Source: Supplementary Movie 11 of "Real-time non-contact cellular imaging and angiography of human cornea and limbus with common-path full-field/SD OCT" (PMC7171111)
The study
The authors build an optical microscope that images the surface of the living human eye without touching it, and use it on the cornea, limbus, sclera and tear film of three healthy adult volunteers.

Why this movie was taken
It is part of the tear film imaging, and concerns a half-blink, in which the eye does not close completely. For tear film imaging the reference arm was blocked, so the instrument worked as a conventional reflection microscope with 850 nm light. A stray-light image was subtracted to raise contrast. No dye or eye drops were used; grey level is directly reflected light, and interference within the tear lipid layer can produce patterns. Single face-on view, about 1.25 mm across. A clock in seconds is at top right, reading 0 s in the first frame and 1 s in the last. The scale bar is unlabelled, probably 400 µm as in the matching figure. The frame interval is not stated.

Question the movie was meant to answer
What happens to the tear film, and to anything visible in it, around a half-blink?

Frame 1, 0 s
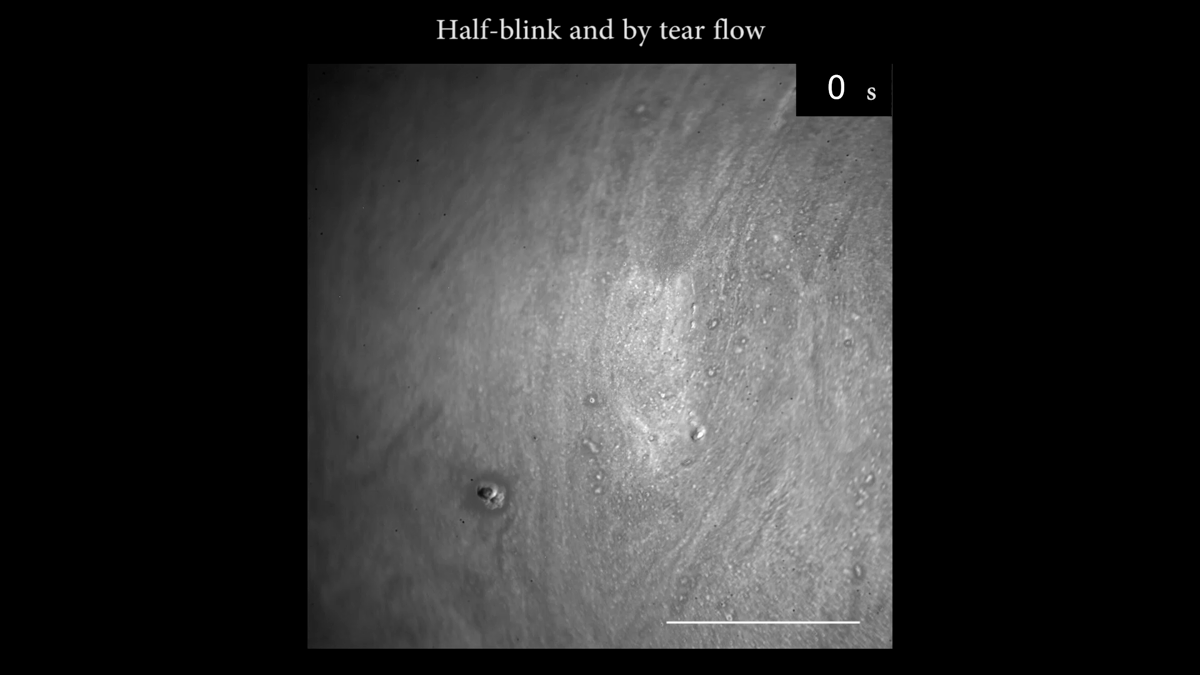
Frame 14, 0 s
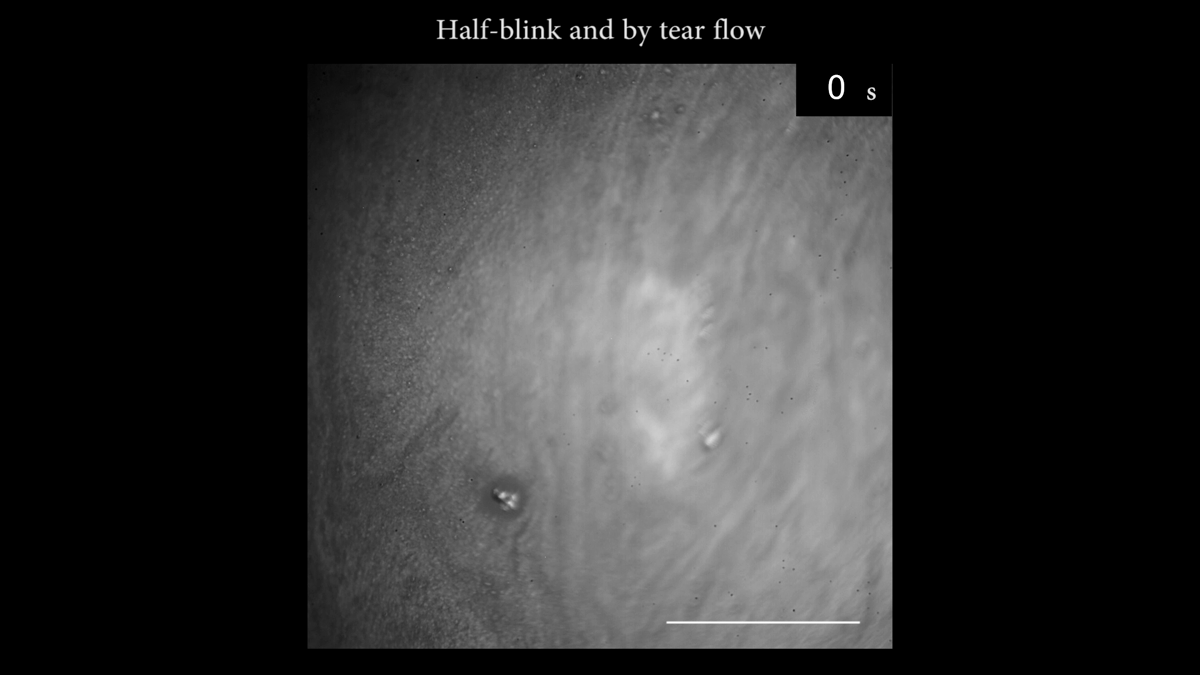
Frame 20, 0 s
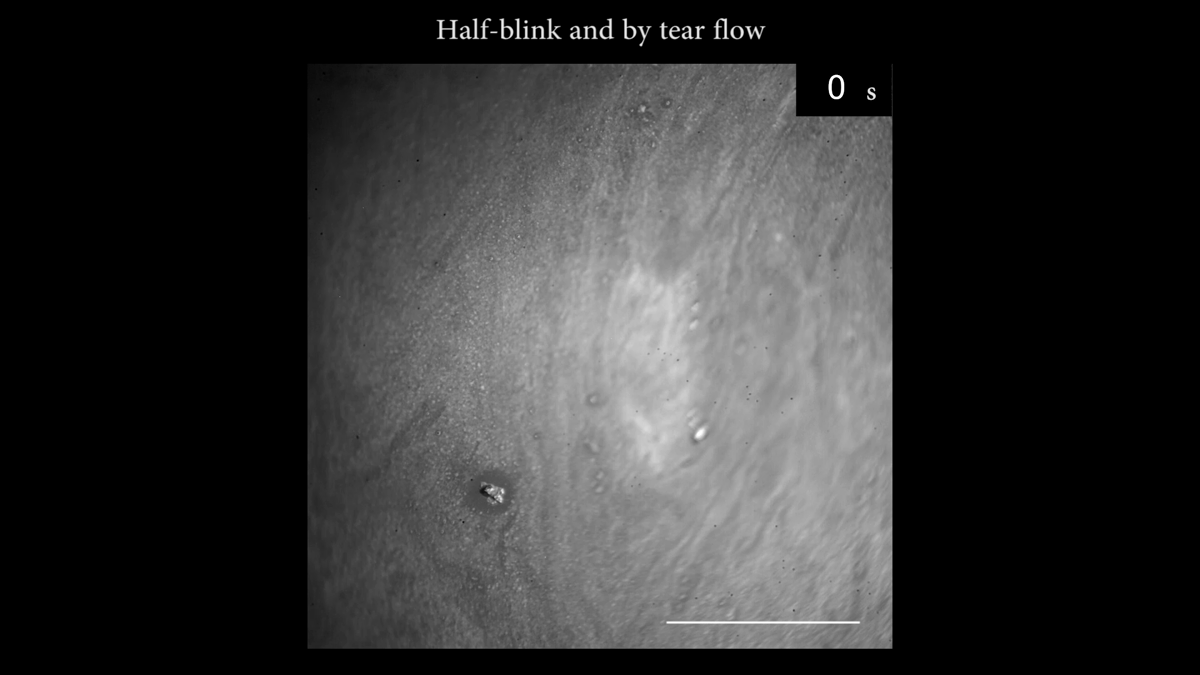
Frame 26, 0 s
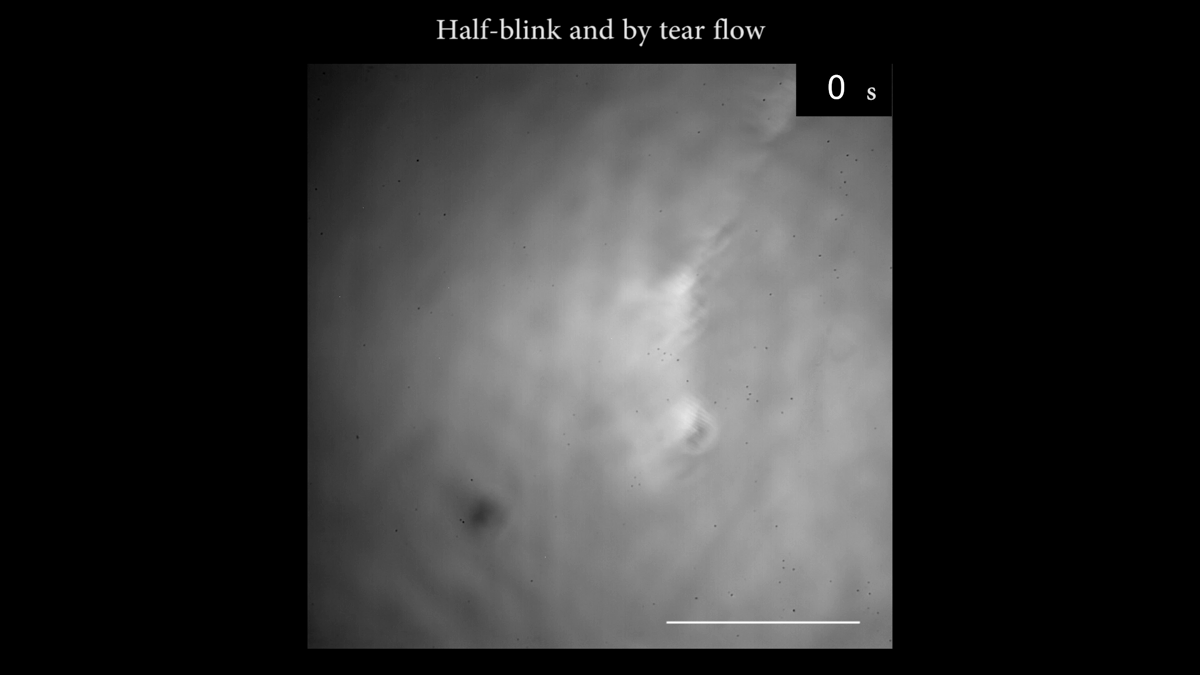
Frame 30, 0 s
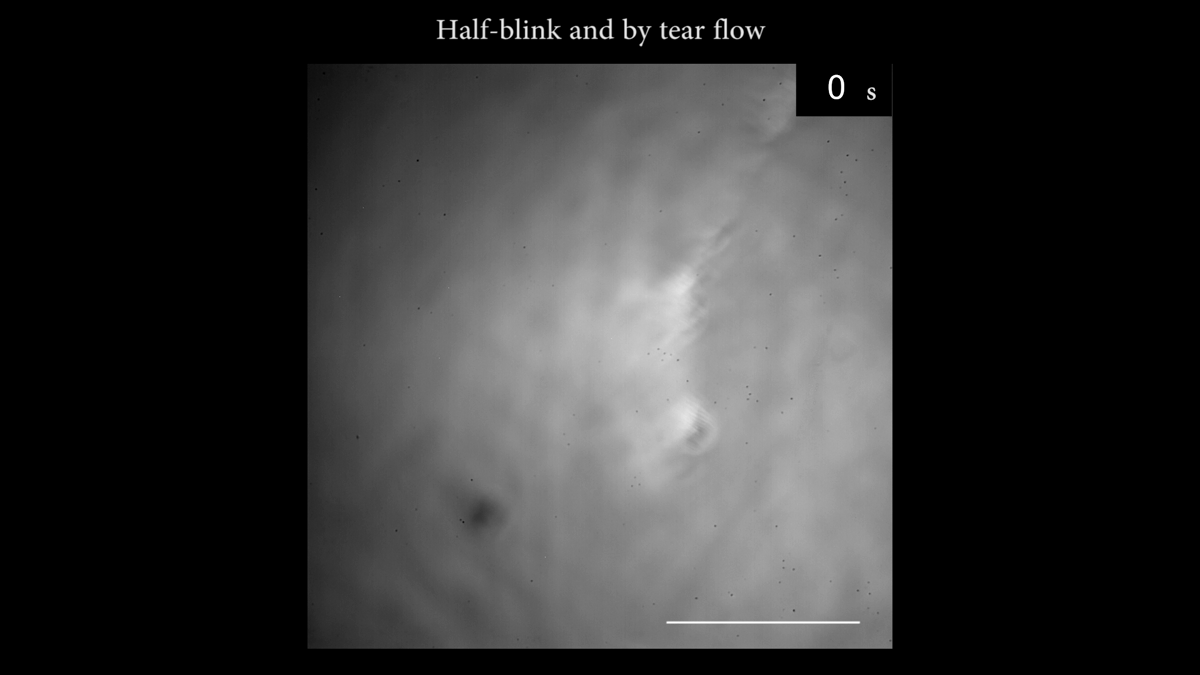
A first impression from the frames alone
Recovery leaves a permanent local set: a blunt tongue persists and the local gap stays open. Seen: before the half-blink the patch ends in two roughly level points with beads beside one of them. Afterwards a smooth blunt tongue projects past the other point, and it is still there in the last frame under focus similar to the first. The rounded body ends about 90 µm from the fleck instead of about 60 µm, even though its distance to the large particle has recovered. Inference: distant parts of the film return while the nearest contact yields, as if the strip slipped along a fault beside the patch. That would be a plastic component next to an elastic one. Slow continuing return beyond the movie's end is an alternative.

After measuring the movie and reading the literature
Tear film recovers, but one seam stays offset
In one eye after one partial blink, most of the tear film returned almost to where it was, but a narrow strip ended about 30 micrometres out of place against the patch beside it; the movie is too short to say whether that offset would have lasted.

Permanence, the first reader's boldest word, cannot be tested: there is one half-blink in one eye, the record is under two seconds by its clock, and no repeat exists. The displacement itself is confirmed.

The movie contains 17 distinct images. The first and last are equally sharp and register well, median correlation 0.87. Between them the rounded body moves from 65 to 88 µm from the fleck, while its distance to the large particle stays at 447 µm. The tongue moves 33 µm against the neighbouring point of the patch. Two of two focus-matched before/after pairs agree; a pair before the half-blink shows no change.

Three details correct the first reading. First, the tongue is not new: the same rounded tip and beads are in frame 1, level with the other point. Second, tongue and rounded body are 305 µm apart before and after, and both are within about 4 µm vertically of their place relative to the large particle. The left patch and fleck are the parts still displaced, by 23-33 µm. Third, displacement steps sharply at the strip's left edge, grades on the right and has no step below it; an affine fit for eye rotation leaves the step. This fits slip along a seam, but layers sliding at different depths are not excluded.

Recovery was large. The tongue offset fell from 77 to 17 px, about 78%. Whether it had stopped is unclear. Over the last three images the body-fleck gap was flat within 0.4 px, while three of three other cross-seam pairs closed by 1.7-4.2 px. Focus was sharpening then, and focus changes alone cost up to 3 px in the control, so neither result decides. Curve fits with and without an offset are nearly equal, one pair fits no offset at all, and two give impossible overshoots. An abnormal step between frames 63 and 70 suggests missing time or another disturbance.

Partial support for a lasting component comes from one particle pair in Movie 10, which changes spacing and orientation across a full blink and keeps that arrangement to 55 s in Fig. 7c-f. The authors already say that particles change locations only from blink to blink; the half-blink seam is not described in the text, Fig. 7, review file or supplement list. Elasticity and friction are the known description of lipid layer spread after blinks. What remains new is one measured example of localised slip with incomplete recovery. Its cause is inferred, not shown.

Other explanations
1. Slow full recovery, no plastic set: about 0.45. For: offset shrinking through 70 -> 94 in focus-similar images; zero-asymptote fit acceptable. Against: body-fleck flat in the last three images; full-blink pair in Fig. 7c-f.
2. Tongue hidden by focus or grain in frame 1: about 0.02. It is present in frame 1, but its position relative to the left point changed by 33-35 µm in 2 of 2 focus-matched pairs and by 0 in the pre-half-blink pair.
3. Registration, rotation, parallax or perspective artefact: about 0.03. An affine term of about 0.016 rad exists and focus changes cost up to 3 px, but neither makes a 17-20 px step across 25-40 px.
4. Layers at different depths sliding over one another instead of a seam in one sheet: about 0.25, not excluded by one face-on view. For: the paper places particles in both lipid and aqueous layers. Against: sharp left edge but graded right side; beads, tongue and body move together in the sharp pair.
5. Second lid movement or missing time: possible. The 63->70 slip step is 14.6 px between steps of 6.2 and 4.4, so rates per image are unreliable.
Rivals 1, 4 and 5 can be true together; the figures do not sum to 1.

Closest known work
Nearest: PMC7171111 (opened; source). Same: particles keep a changed arrangement after a full blink. Differs: no strain map, no half-blink measurement.
Nearest outside it: PMC10142029 (opened; passages read). Review with an exponential law for lipid layer spread after a blink, characteristic time set by elasticity over friction, citing Yokoi 2008 (not opened). Same: viscoelastic motion of the lipid layer in vivo. Differs: whole-layer upward spread; no local slip or residual offset in the passages read.
PMC13315710 (opened; passages read): tear film formation studies with particle speeds after blinks; no strain map there.
PMC7963170, PMC6678947 (opened; passages read): elasticity of meibum or tear lipid films in vitro, not in vivo slip.
Left as new: localised slip along one seam during a half-blink and its incomplete recovery, measured in one event. The search covered openly licensed titles and abstracts only (10 searches).

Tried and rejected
Duplicate frames averaged to 17 images; static dust masked.
Focus as the cause: rejected for the offset with 2 of 2 focus-matched pairs, but not for the late closing, where focus changes and the pre-half-blink error reaches 3 px.
Global rotation or shear: affine fit leaves the step.
Permanent offset from curve fits: cannot decide; several fits contradict each other.
Dense registration of Movie 10 across the blink failed (35-53 of 262 patches above NCC 0.6), also for one of two later pairs (67 of 262), while 232 vs 304 succeeded (248 of 262); so no pattern-wide test was possible. The particle pair was unreliable in blurred frames 160-220 and 262-292, where the small particle was lost; those values (up to 97 µm) were set aside.
Literature: nothing closer in checks.

